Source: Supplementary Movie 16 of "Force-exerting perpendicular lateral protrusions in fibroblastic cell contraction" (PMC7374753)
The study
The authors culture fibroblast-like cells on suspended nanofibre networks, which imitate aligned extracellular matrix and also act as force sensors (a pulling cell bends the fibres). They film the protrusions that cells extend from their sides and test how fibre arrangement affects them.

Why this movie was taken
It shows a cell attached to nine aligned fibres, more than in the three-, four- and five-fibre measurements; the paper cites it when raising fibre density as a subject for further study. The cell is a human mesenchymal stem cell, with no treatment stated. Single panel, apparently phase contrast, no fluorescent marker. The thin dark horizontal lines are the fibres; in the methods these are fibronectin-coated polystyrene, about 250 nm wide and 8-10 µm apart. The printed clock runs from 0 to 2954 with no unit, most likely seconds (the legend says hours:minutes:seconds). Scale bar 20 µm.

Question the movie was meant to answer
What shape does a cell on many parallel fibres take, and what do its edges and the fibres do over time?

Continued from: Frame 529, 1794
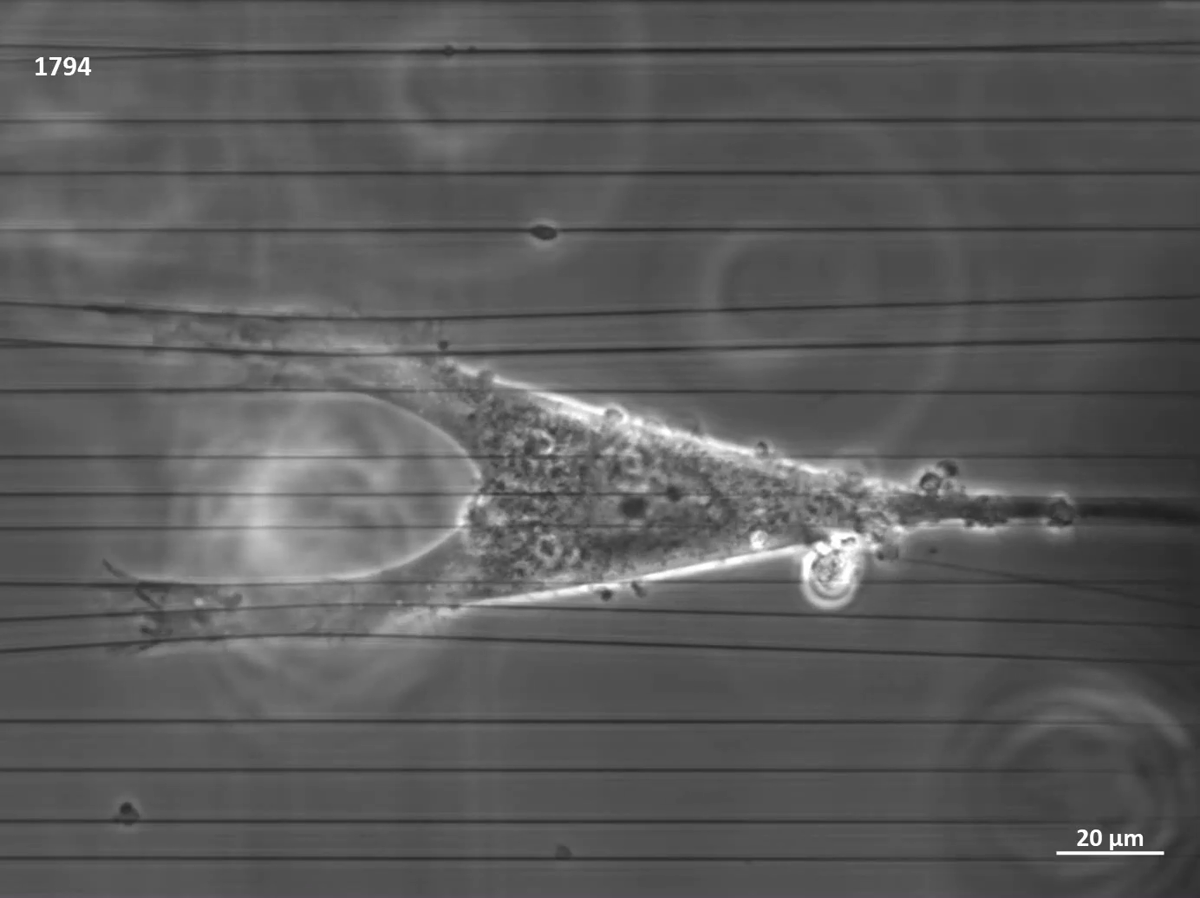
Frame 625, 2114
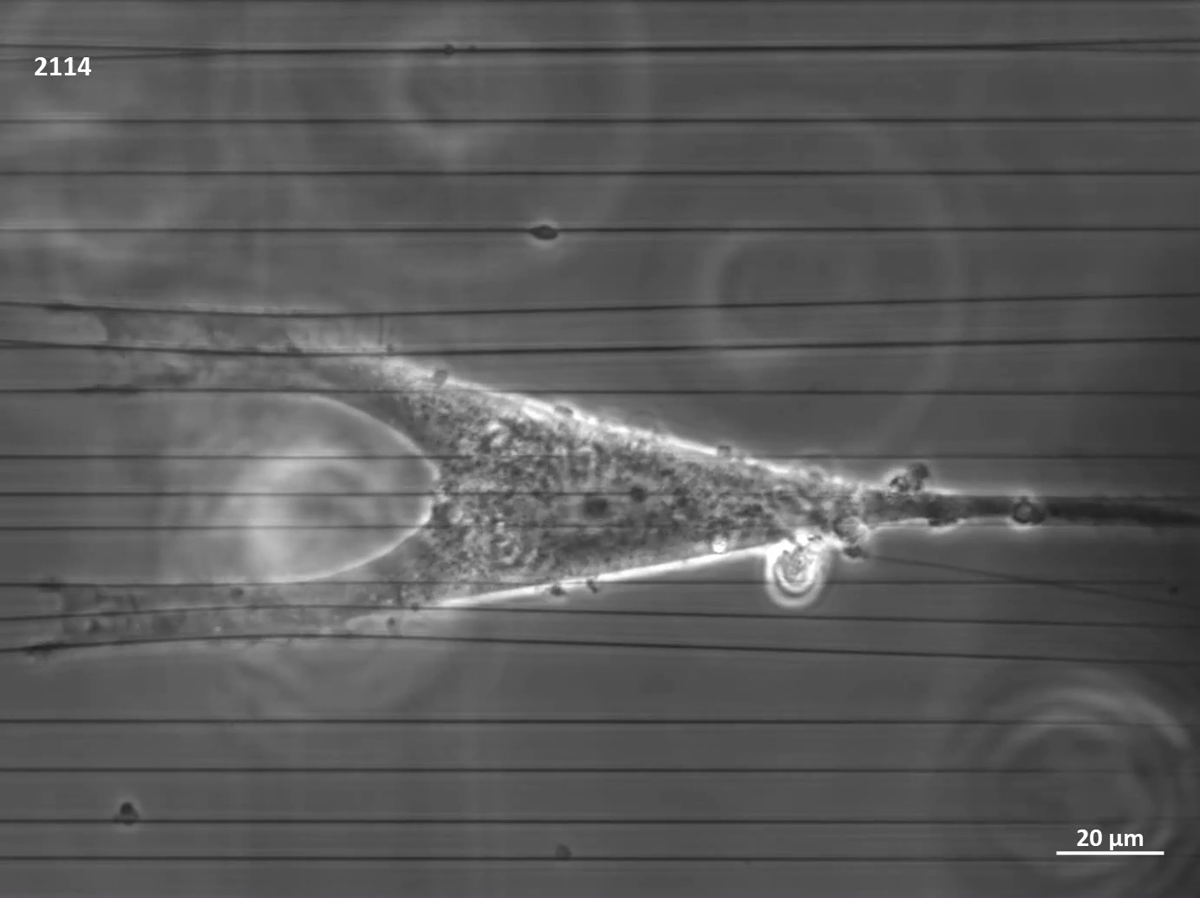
The cell completes another round of front spreading on both sides, and its fingers give way to broader sheets. The lower arm gains about 13-18 µm, and the finger that crossed its innermost fibre disappears early without catching the next one. The tip becomes a thin sheet with an inward-curved front margin between leading points on the fibres. The upper arm forms a similar notch between its two outer fibres and spreads much farther along the next fibre inward. Actin assembly probably advances fastest along adhesive fibres, while tension holds back the unsupported membrane between them: a small version of the cell's large concave edge.

The concave edge, nuclear spots, neck and tail beads all advance by about 7 µm, so body and visible tail again move almost as one.

Fine strands stand between the two outer fibres at the upper arm's rear; they could be lateral spikes or retraction fibres. The lower arm's rear margin keeps peeling forward. The outer bow is similar or very slightly flatter. The inner fibre remains bent toward the upper arm, dipping from about 1.0 to 0.7 µm and recovering to about 0.9 µm as the sheet spreads along it, so this arm still pulls a third fibre.

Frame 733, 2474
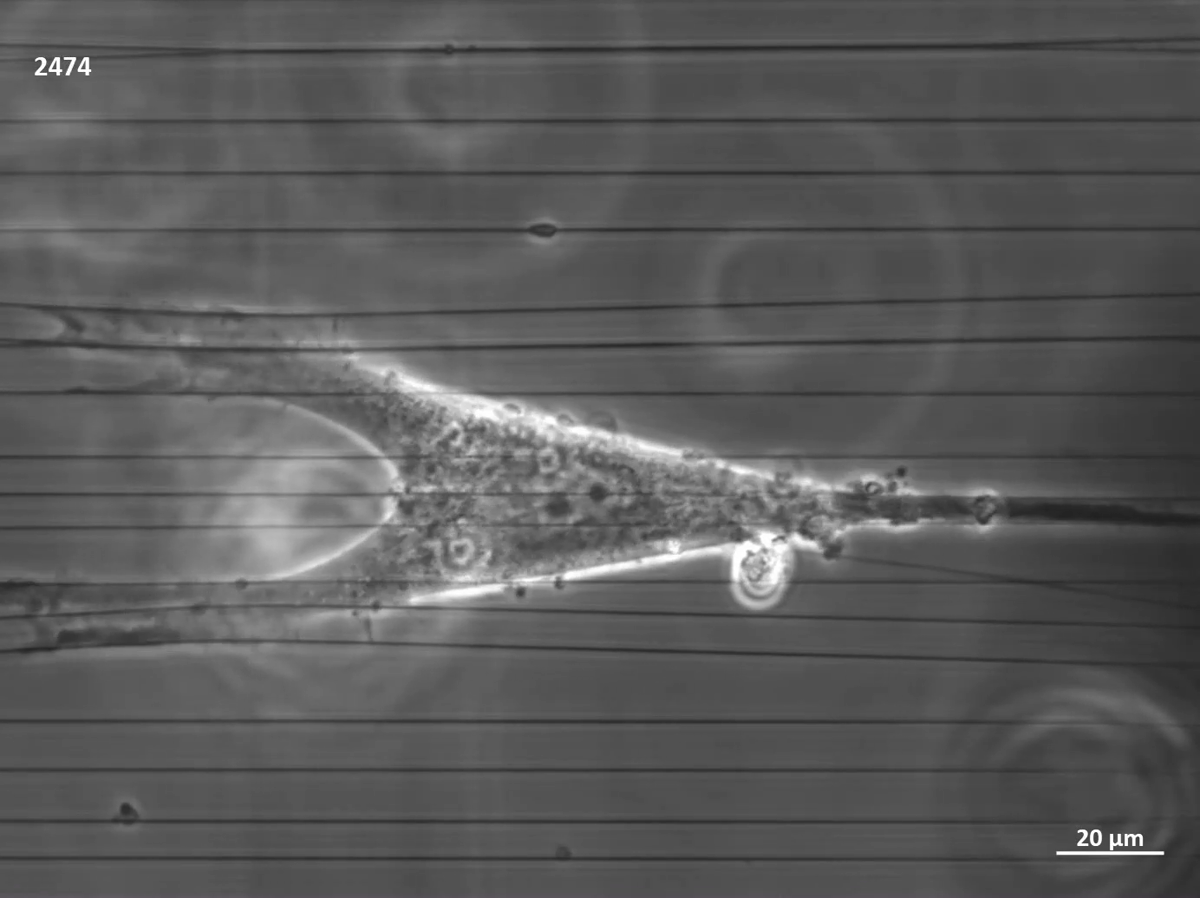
The cell keeps gliding forward with body and visible tail moving as one, but its pull on the fibres in view is easing. The concave edge, nuclear spots, neck and tail beads each advance by about 6-8 µm. The upper arm's front notch moves a similar distance, so front spreading now roughly keeps pace with hauling instead of coming in a burst. The lower arm's front passes out of view, so its gain cannot be measured.

The inner fibre held by the upper arm relaxes from about 0.9 to 0.4 µm, although membrane still lies along it. The outermost fibres also spread slightly, from about 60 to 61.5 µm at their narrowest. Adhesions on the inner fibre are probably losing load; the outer change could mean weaker pull or grips moving beyond the view.

Short spikes fringe the lower arm midway. A thick, dark ridge then forms along its outermost fibre, probably a ruffle of actin-rich membrane piling up at that margin. No spike bridges to a free fibre.

The fine strands behind both arms recur progressively farther forward. Either they travel with the rear margin or new ones replace old ones, so they are unlikely to be lasting, fixed anchors.

Ring-like vesicles near the nucleus look clearer, possibly growing vacuoles or simply a focus change.

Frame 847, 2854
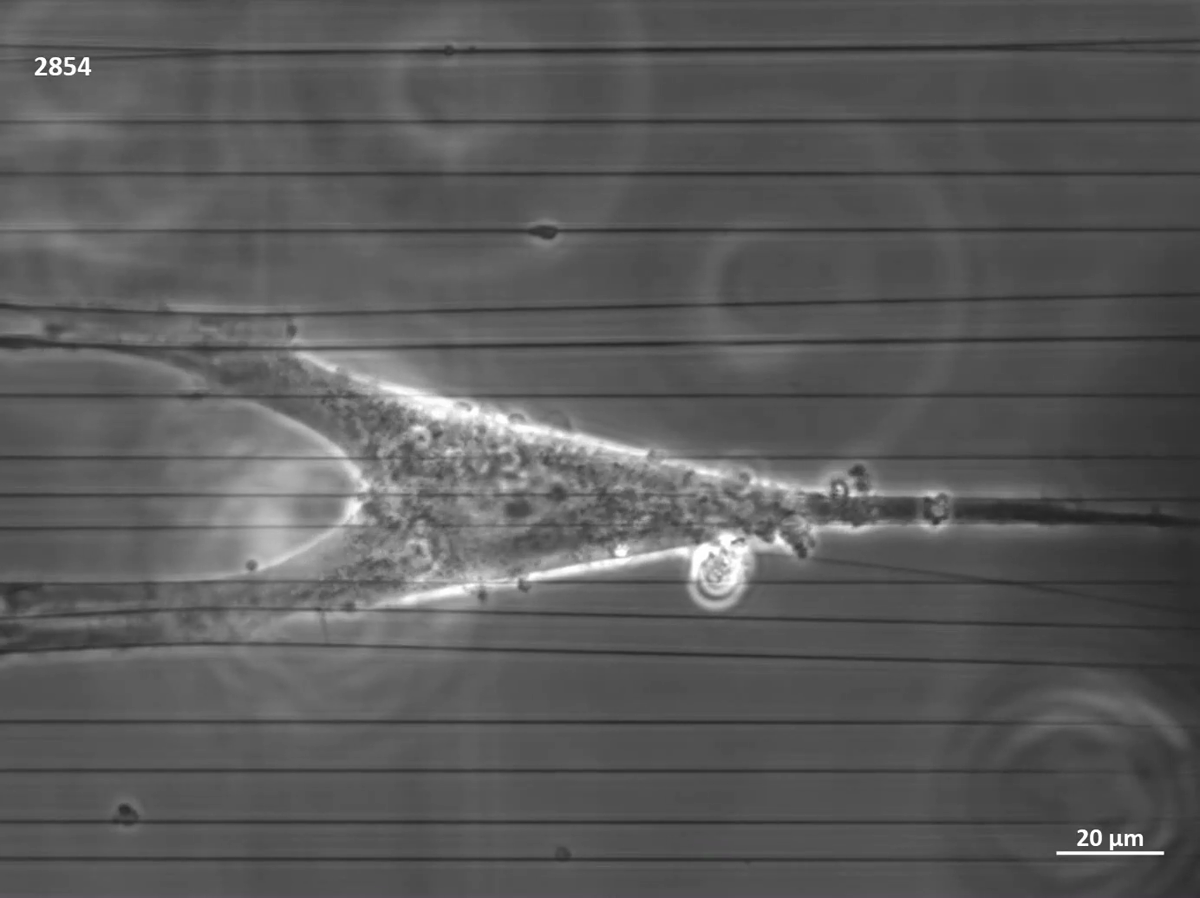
The upper arm is letting go of the inner fibre that it had pulled. The fibre returns to its resting line by about clock 2600, while the membrane along it withdraws by roughly 20 µm, mostly between clock 2520 and 2740, leaving a second, smaller concave edge between that fibre and its outer neighbour. The fibre unloads before the withdrawal is complete, so adhesions probably release their tension first and the membrane then recoils toward the arm.

The cell's rear is also gaining slightly on its front. The tail beads move forward about 9 µm and the neck and nuclear spots about 7-8 µm, against nearly 7 µm for the concave edge. The body therefore shortens slightly, reversing its earlier stretch. Probably rear adhesions yield more easily while actomyosin keeps contracting; both arms' rear corners also advance about 8 µm. The lower arm's dark ridge disperses, as expected of a passing ruffle.

The ring-like vesicles travel with the cell without enlarging, which weakens the suggestion of growing vacuoles. No spike bridges to a free fibre. The outer fibres remain bowed, slightly less than before in the part still visible.

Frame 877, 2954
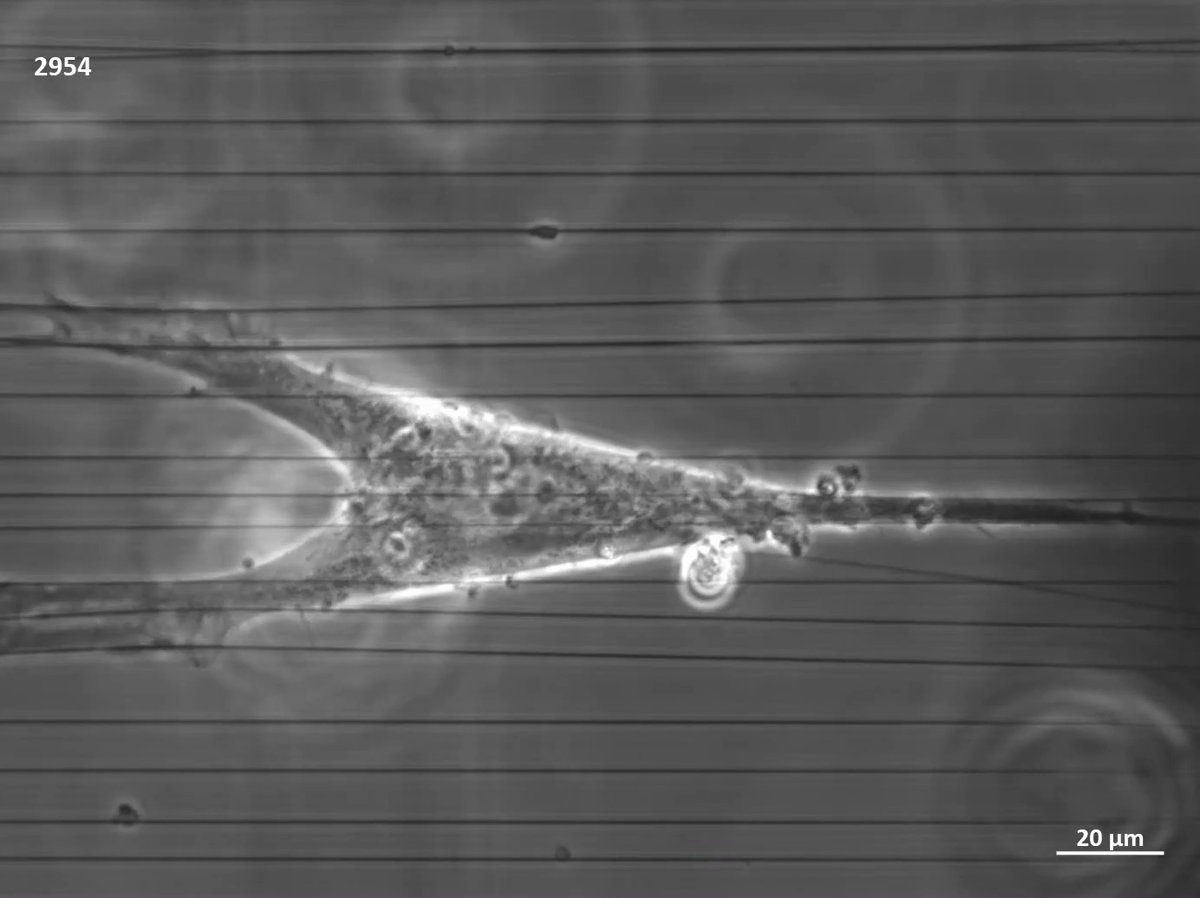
The cell ends the movie still gliding forward, with its upper arm releasing more of its rear. The concave edge, nuclear spots, neck and tail beads each move about 2-3 µm, so the slight body shortening does not clearly continue. The square rear corner of the upper arm's sheet stays on the outermost fibre until late, then gives way to a slanted margin with short spikes. Old adhesions probably fail abruptly there, as in the earlier rear release; some spikes may be retraction fibres. The lower arm's rear margin also peels forward by about 5 µm.

The tail now narrows onto one of the two middle fibres that flank it, and these fibres are drawn together behind the cell, about 4.5 µm apart against 7 µm ahead of it. The tail is therefore still a loaded attachment.

The rings near the nucleus sharpen late along with other detail, favouring focus over vacuole growth.

The outer fibres remain bowed but less so in view, about 63 µm apart at their narrowest against 58 µm at the start. Over 70-77 µm of travel, the cell has kept its fork while tips and spikes turned over. It pulled one inner fibre for most of that time and then released it; no spike visibly bridged to a free fibre.

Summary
This human mesenchymal stem cell crawls along nine suspended fibres as a fork, with two arms in front, a concave edge between them, and a tail behind. Integrin adhesions presumably grip the fibronectin while actomyosin tension bows the outer fibres inward and hauls the body forward. The body travels about 70-77 µm, near 2 µm per minute for much of 394-1534 and about 1.2 after 1794. The arm tips stall or fluctuate around 394-654, then spread in bursts, notably by 914, 1534, 1794 and 2114. Rear corners release stepwise, especially around 1114-1314 and near 2954, while the tail lengthens into a strip that leaves the view.

The upper arm also recruits a third fibre. A side protrusion catches it around 290-330 and bends it toward the arm by up to about 1.2 µm, while neighbouring and free fibres barely move. The pull weakens around 1154, returns by 1434, fades after about 2270, and is gone by about 2600 as the arm withdraws from that fibre. Spikes on the arms' outer sides turn over without visibly bridging to a free fibre.

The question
The movie answers this partly. The shape is clear: at 0, 914, 1534, 2114 and 2954, the cell is forked, with a smooth concave edge crossing the middle fibres. That edge keeps moving forward, while the arms' margins ruffle, spread and peel. The outer fibres bow inward, and the point of greatest bow travels forward with the cell. Of the inner fibres, the third is pulled outward by the upper arm for most of the movie, two middle ones are pinched together by the tail, and the one beside the third stays nearly straight. At its narrowest visible point, the outermost spacing widens gradually from about 58 to 63 µm. This could mean weaker pull, or grips moving toward stiffer fibre ends or out of view. Bending shows that the cell pulls, but no force was calculated here. One cell cannot establish the effect of fibre number, and the tail and late arm tips lie outside the view.

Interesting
1. The body glides rather smoothly while the tips advance in bursts. Actomyosin hauling may be buffered from local actin assembly. In epithelial cells, actin cables at concave fronts contract to pull cells forward [PMC10482382]; the concave edge here might work similarly, which is a guess. Imaging actin, myosin and adhesions together, then briefly inhibiting Arp2/3 or myosin II, would test it.

2. The inner-fibre contact bears load within about a minute, and later the fibre unloads before the membrane has finished withdrawing. Adhesions may therefore let go of tension before the protrusion retracts. I am confident in the bending, less in the cause; imaging adhesions and fibre position together would test it.

3. A fine oblique strand trails from the neck across a fibre, and its visible length grows from 914 to 2954. It also shifts sideways by about 2 µm, so it is not simply a stationary fibre being uncovered. It may be a retraction fibre anchored behind, or a stray nanofibre dragged by the cell. A membrane label would identify it, and cutting it with a laser would show whether it carries tension.

